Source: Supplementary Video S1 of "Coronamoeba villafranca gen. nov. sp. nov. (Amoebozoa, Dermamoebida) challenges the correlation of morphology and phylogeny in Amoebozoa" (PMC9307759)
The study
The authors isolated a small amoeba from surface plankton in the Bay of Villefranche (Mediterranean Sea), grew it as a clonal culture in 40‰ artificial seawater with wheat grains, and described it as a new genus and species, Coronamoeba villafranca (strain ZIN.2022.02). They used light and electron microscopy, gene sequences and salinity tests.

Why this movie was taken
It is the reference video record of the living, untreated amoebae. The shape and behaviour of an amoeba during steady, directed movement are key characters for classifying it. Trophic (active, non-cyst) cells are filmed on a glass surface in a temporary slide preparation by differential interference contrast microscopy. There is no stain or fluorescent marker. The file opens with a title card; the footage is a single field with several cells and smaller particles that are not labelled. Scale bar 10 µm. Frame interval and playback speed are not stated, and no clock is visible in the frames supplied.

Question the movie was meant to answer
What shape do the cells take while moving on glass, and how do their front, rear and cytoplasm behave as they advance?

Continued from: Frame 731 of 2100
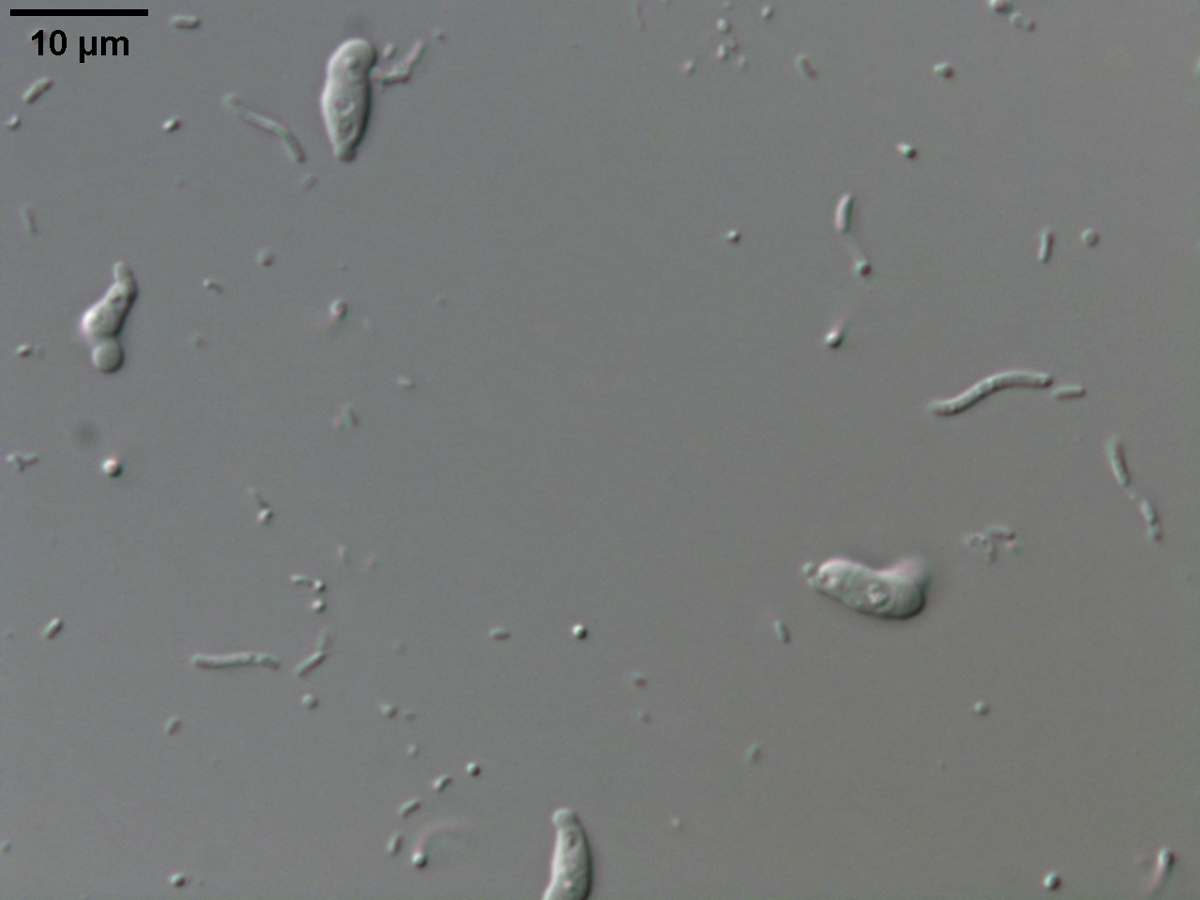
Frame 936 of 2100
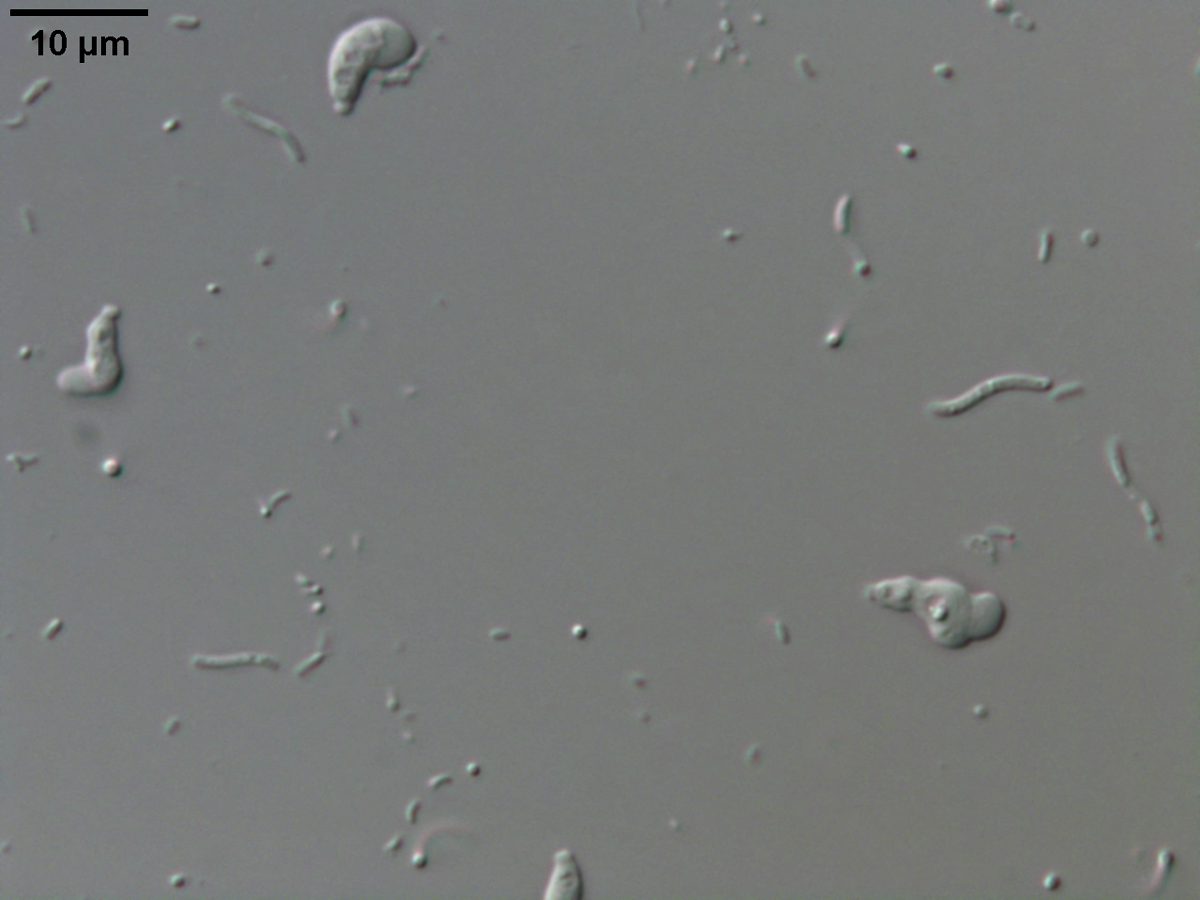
The amoebae let competing lobes form and then keep only some of them. The central cell abandons the raised lobe I took for its next front: it slips back along the flank and sinks into the body while a clear cap grows ahead, in focus and so probably near the glass. Perhaps only a lobe that grips the surface can hold pressure-driven flow, or the new cap simply vented the pressure. The cap widens and bends aside, and the large inclusion with its refractile granule follows into the bend. A second cap then bulges from the outer side, restoring the old heading. The front gains about 5.5 µm and the rear about 4.5 µm, with no trailing thread.

The leftmost cell widens its narrow neck and becomes a rod, then elbows sideways behind a new lobe, repeating its earlier cycle. The upper cell, which had been going straight, curls its broad clear front around the neighbouring bacteria, which stay outside it; contact may have guided this turn, but the other cells turned without such a cue. The lower cell's rear knob remains as it leaves view.

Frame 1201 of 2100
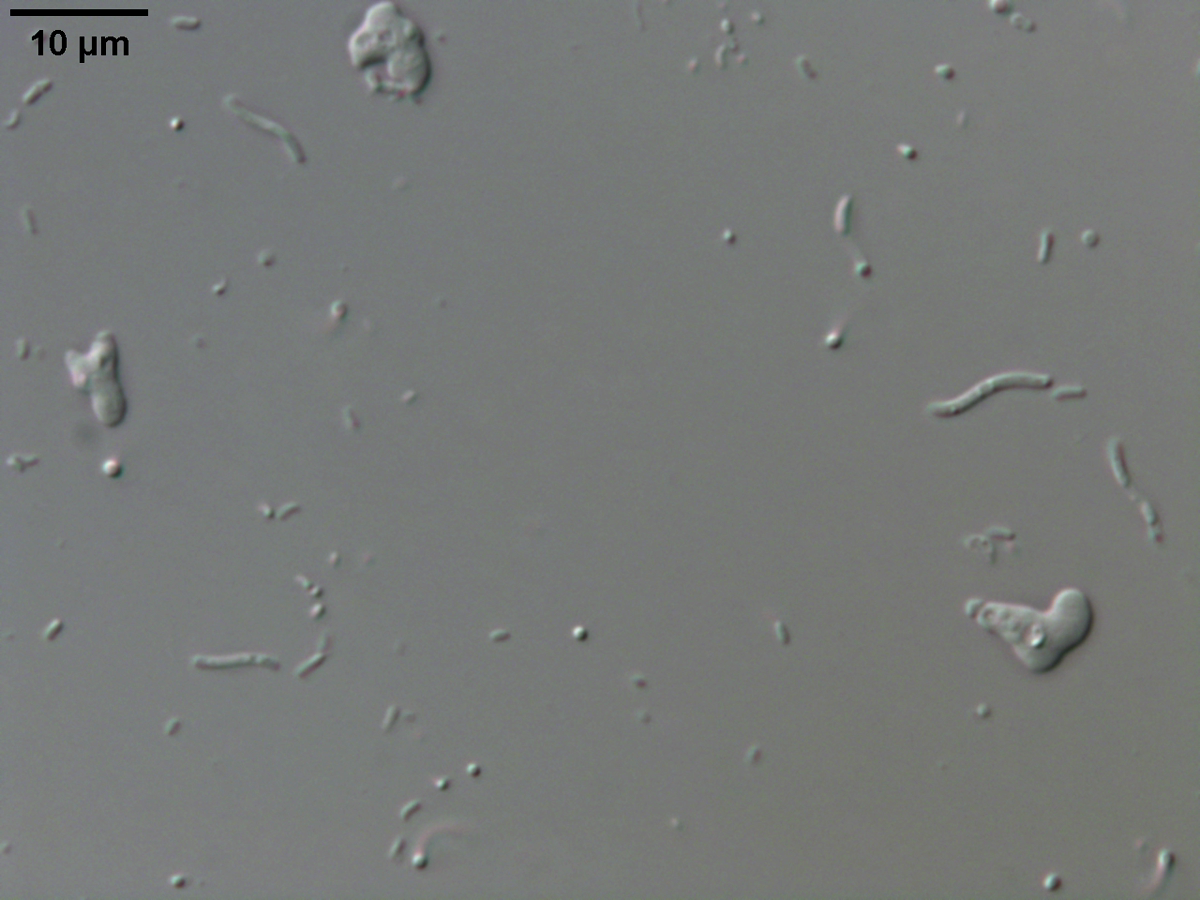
The amoebae steer with the front while the rear simply keeps coming. In the central cell, the terminal cap merges into one broad clear front and the bent body straightens into a tongue. A new lobe then swells from one flank and turns the cell into an elbow. Throughout, the rear advances almost evenly, about 7.5 µm in all, while the front gains about 6.5 µm. Rear contraction is therefore probably continuous, with local cortical yielding deciding where its pressure is spent. The refractile granule stays just behind the clear zone, and the rear rounds into a small knob without trailing threads.

The leftmost cell swells a raised, clear bleb in the crook of its elbow, then grows a new front from the outer bend while the old lobe shrinks to a crumpled, partly defocused remnant. This weakly supports the idea that poorly attached lobes lose.

The upper cell divides its effort and then commits to the bacteria. A second, conical lobe grows from its outer side, away from them, and later draws back to a shoulder. Meanwhile the original front spreads onto the bacterial cluster, shifts or covers a slanting rod, fills with granules and extends along the cluster's far side, so the body becomes a cup with the bacteria in its hollow. This resembles the start of engulfment, but bacteria remain visible at its margin and uptake cannot be resolved.

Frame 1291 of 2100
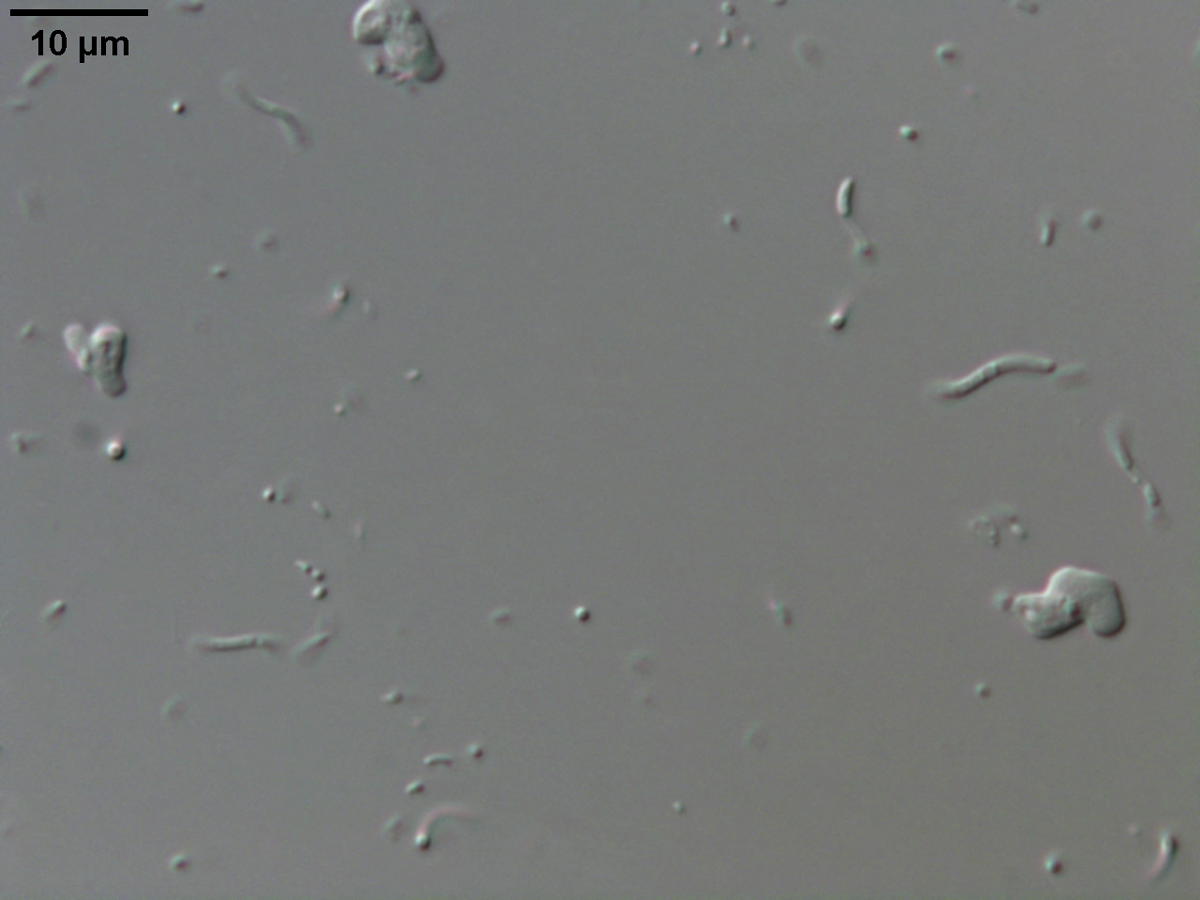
The central amoeba zigzags back toward its old heading by letting its newest lobe turn in its own path. This lobe, which had just bent the cell into an elbow, stops extending sideways. Its outer corner swells, marked off for a while by a faint boundary, and a smooth limb then curls down from it, leaving a deep notch beside the granular body. The former front corner, now the outside of the elbow, draws in by about 1 µm as the limb grows, as expected if one pressure source is shared and the site of yielding shifts. Granules stay behind the new limb, so the cap has not yet filled. The rear advances about 2 µm, its knob narrowly joined to the body.

The leftmost cell reverses its own contest. The front that had been winning draws back by nearly 1 µm and the whole cell shortens by about 1.5 µm. The crumpled side lobe shrinks at first, then swells again into a smooth, rounded, clear lobe, its outline growing by about three quarters. A lobe that has nearly collapsed can therefore be refilled. The upper cell extends its front further around the bacteria and stays hooked over them.

The shared shift and blur of the bacteria reflect stage and focus changes, so defocus cannot show which lobes have lifted, and some of the side lobe's apparent growth may come from focus.

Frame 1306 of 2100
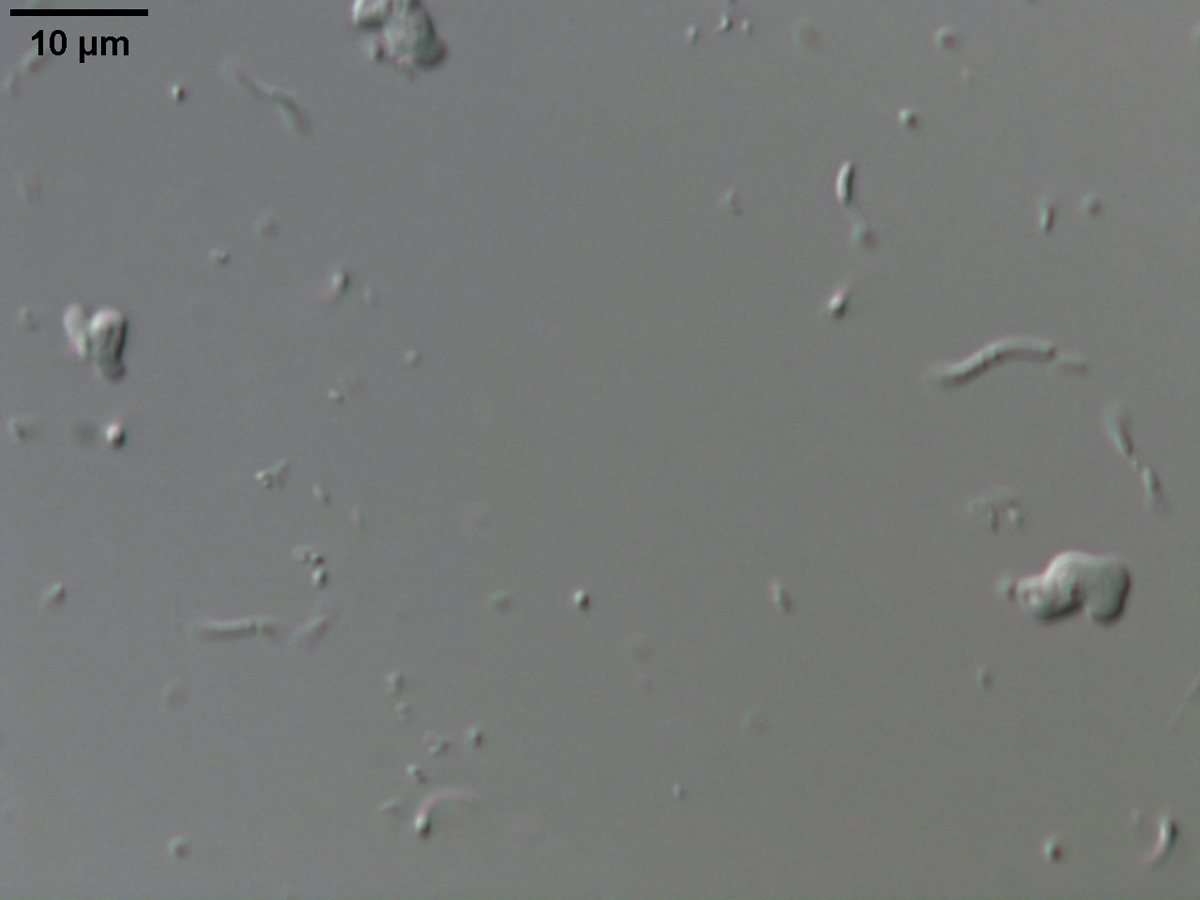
The central amoeba shares its next protrusion between two parts of its front instead of committing to the newest limb. The limb hardly lengthens, while the clear outer corner, which had stalled as the limb grew, pushes out again by about half a micrometre relative to nearby bacteria, turning the slanted front into a blunt, squarer one. The corner fills out before focus softens, so the change is not just blur. The cortex probably yields again beside the limb, letting pressure flow back to a site that had paused. One site therefore does not simply replace another: a stalled region can be reused, and the zigzag is not yet settled.

The granules still stay behind the clear front, and the rear knob advances only slightly, so cytoplasm may mostly be moving within the front for now.

The leftmost cell keeps its re-swollen side lobe, so its competition is still open. The upper cell stays hooked as the field shift carries part of it out of view.

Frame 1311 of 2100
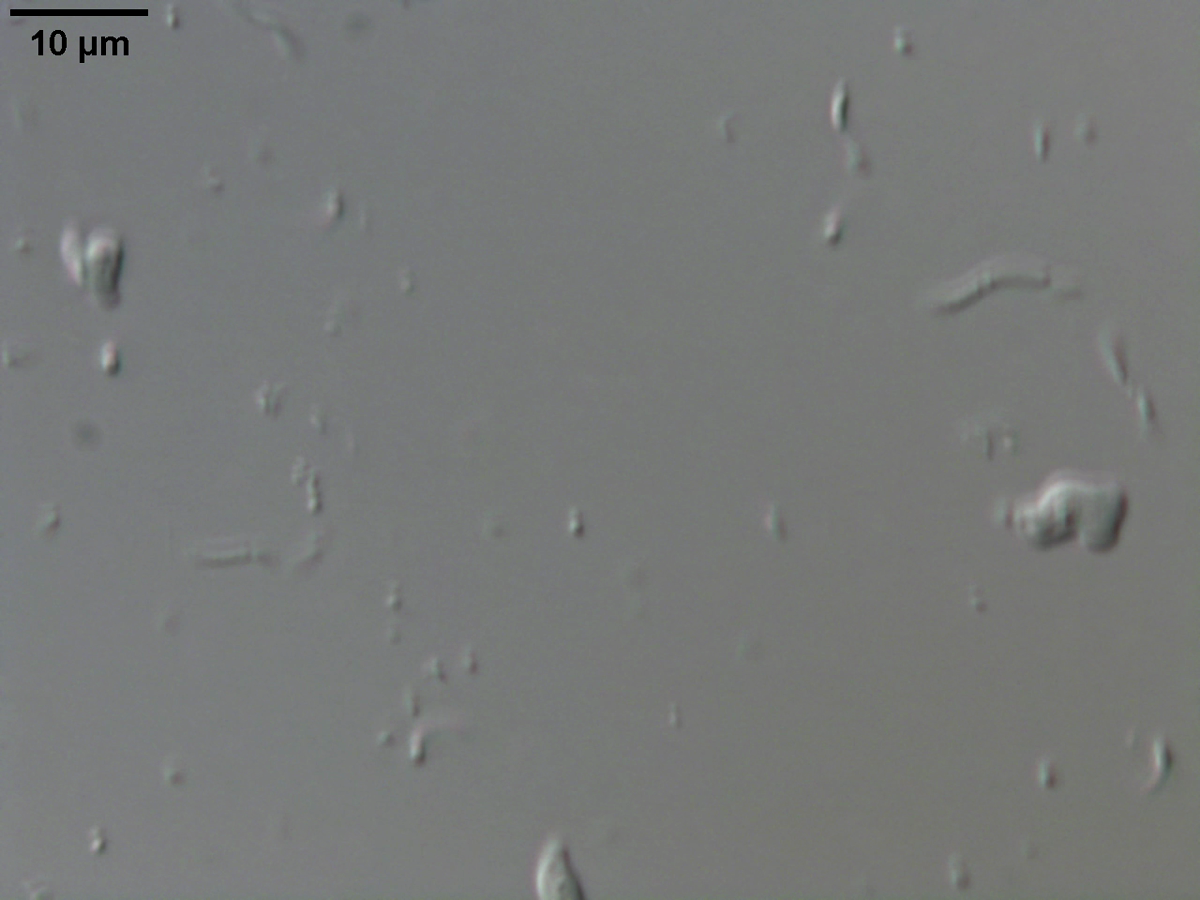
The central amoeba holds its divided front almost unchanged over these five frames, well under a second at the stated normal speed. Its outer corner, curled limb and rear knob all keep their places relative to nearby bacteria, so the corner that had just pushed out has neither collapsed nor clearly grown. The cortex is probably supporting both parts for now. The dip along the clear front between body and corner looks slightly deeper, but focus has softened, so I would not read it as renewed protrusion. Granules still appear confined behind the limb, and which part will lead remains open.

The leftmost cell keeps its paired lobes, with neither side visibly winning. The hooked cell has gone out of view and a smooth, tapering amoeba has come in at the opposite edge, but the bacteria shift by the same 5–6 µm, so this is stage movement, not crawling. The newcomer may be the lower cell that left earlier. Only one end shows, so its direction cannot be told.

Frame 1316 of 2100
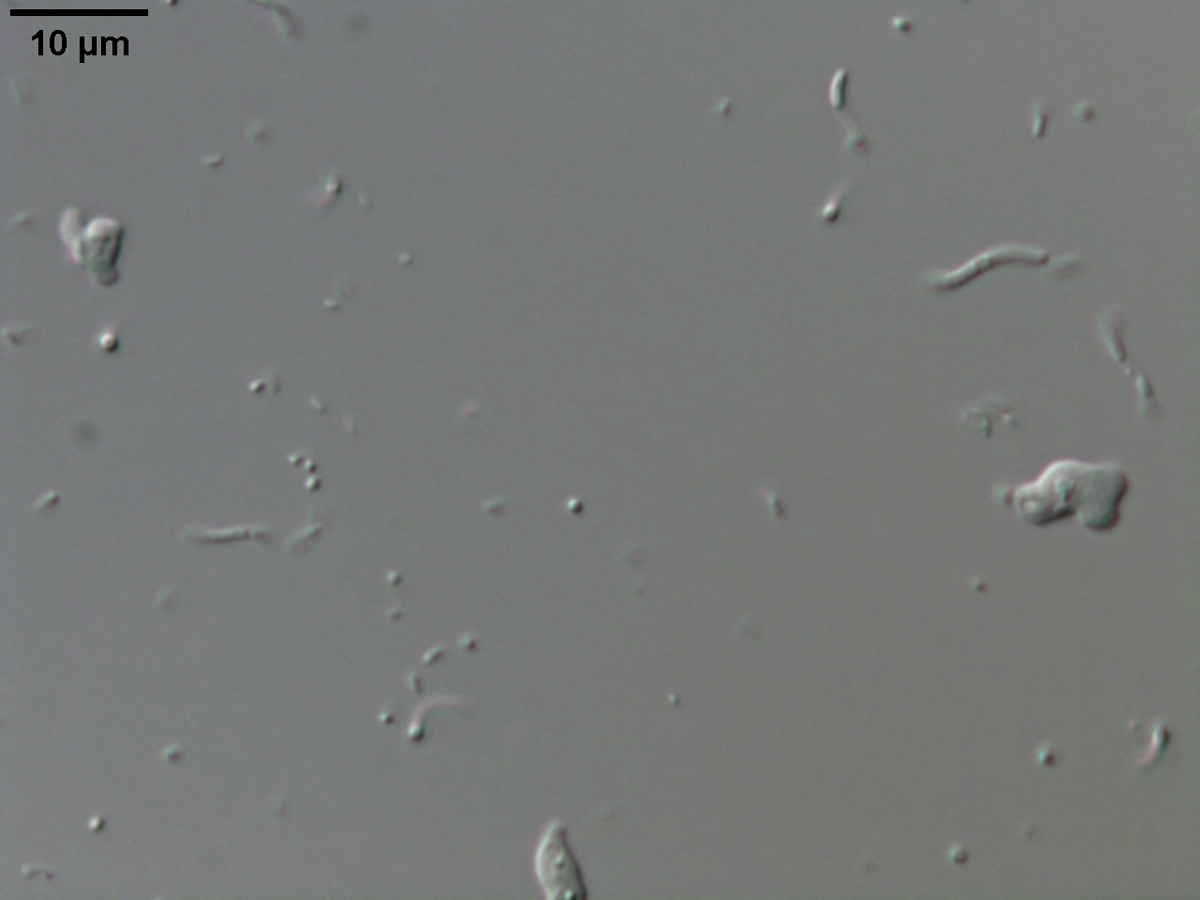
The central amoeba keeps its shared front. Its outer corner, curled limb and rear knob have not moved measurably relative to the bacteria, so it takes no visible step in these few frames. What changes is legibility: as focus returns, the corner and limb join in one broad clear zone filling nearly half the cell, with a refractile granule cluster at its inner border. The dip that seemed to deepen last time is now shallow, so it came from blur. One hyaline region with two bulges fits a shared pressure supply better than two separate fronts. Nearer the rear sits a ring-like inclusion, probably a food vacuole or the nucleus.

The leftmost cell keeps its faint, granule-poor side lobe beside the granular body, still undecided.

The stage shift exposes more of the newcomer: its end narrows to a small knob, with round inclusions behind. By comparison with the other cells this is probably its rear, supporting its identity as the earlier lower cell.

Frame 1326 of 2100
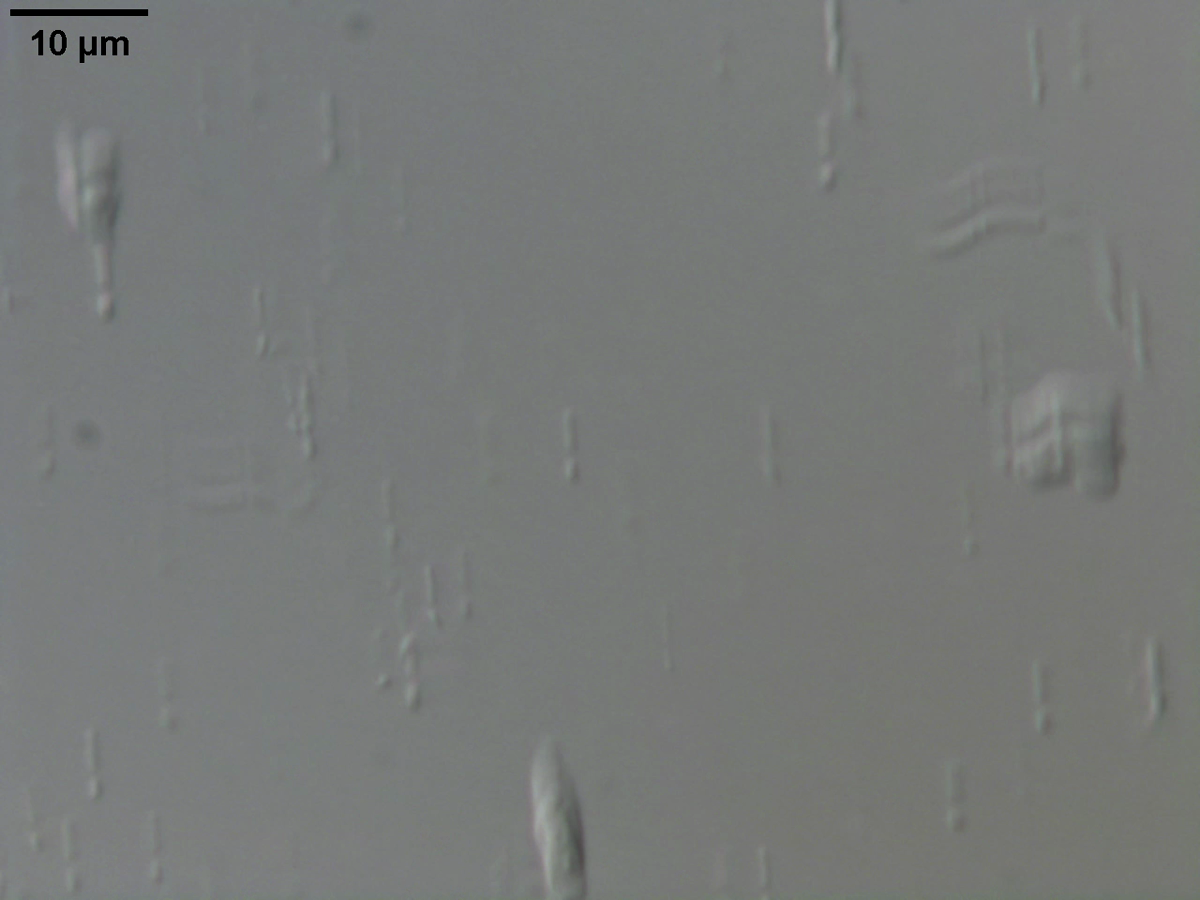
The amoebae show no resolvable step of locomotion here, because the stage moves and smears every cell and bacterium by about the same 5 µm in the same direction. Just before the smear, the central amoeba still has its outer corner, curled limb, ring-like inclusion and rear knob in the same places relative to nearby bacteria. Its shared front has therefore held a little longer, and which part will lead remains undecided.

Two apparent changes are not cell behaviour. The thin stalk behind the leftmost amoeba is the streak of a neighbouring bacterium, not a retraction fibre, so there is still no sign of rear contacts that hold on and draw out threads. The newcomer's longer, smoother outline is likewise blur, not stretching.

The amoebae keep their places among the bacteria, which is compatible with attachment. It does not prove it, since the thin water layer could travel with the glass.

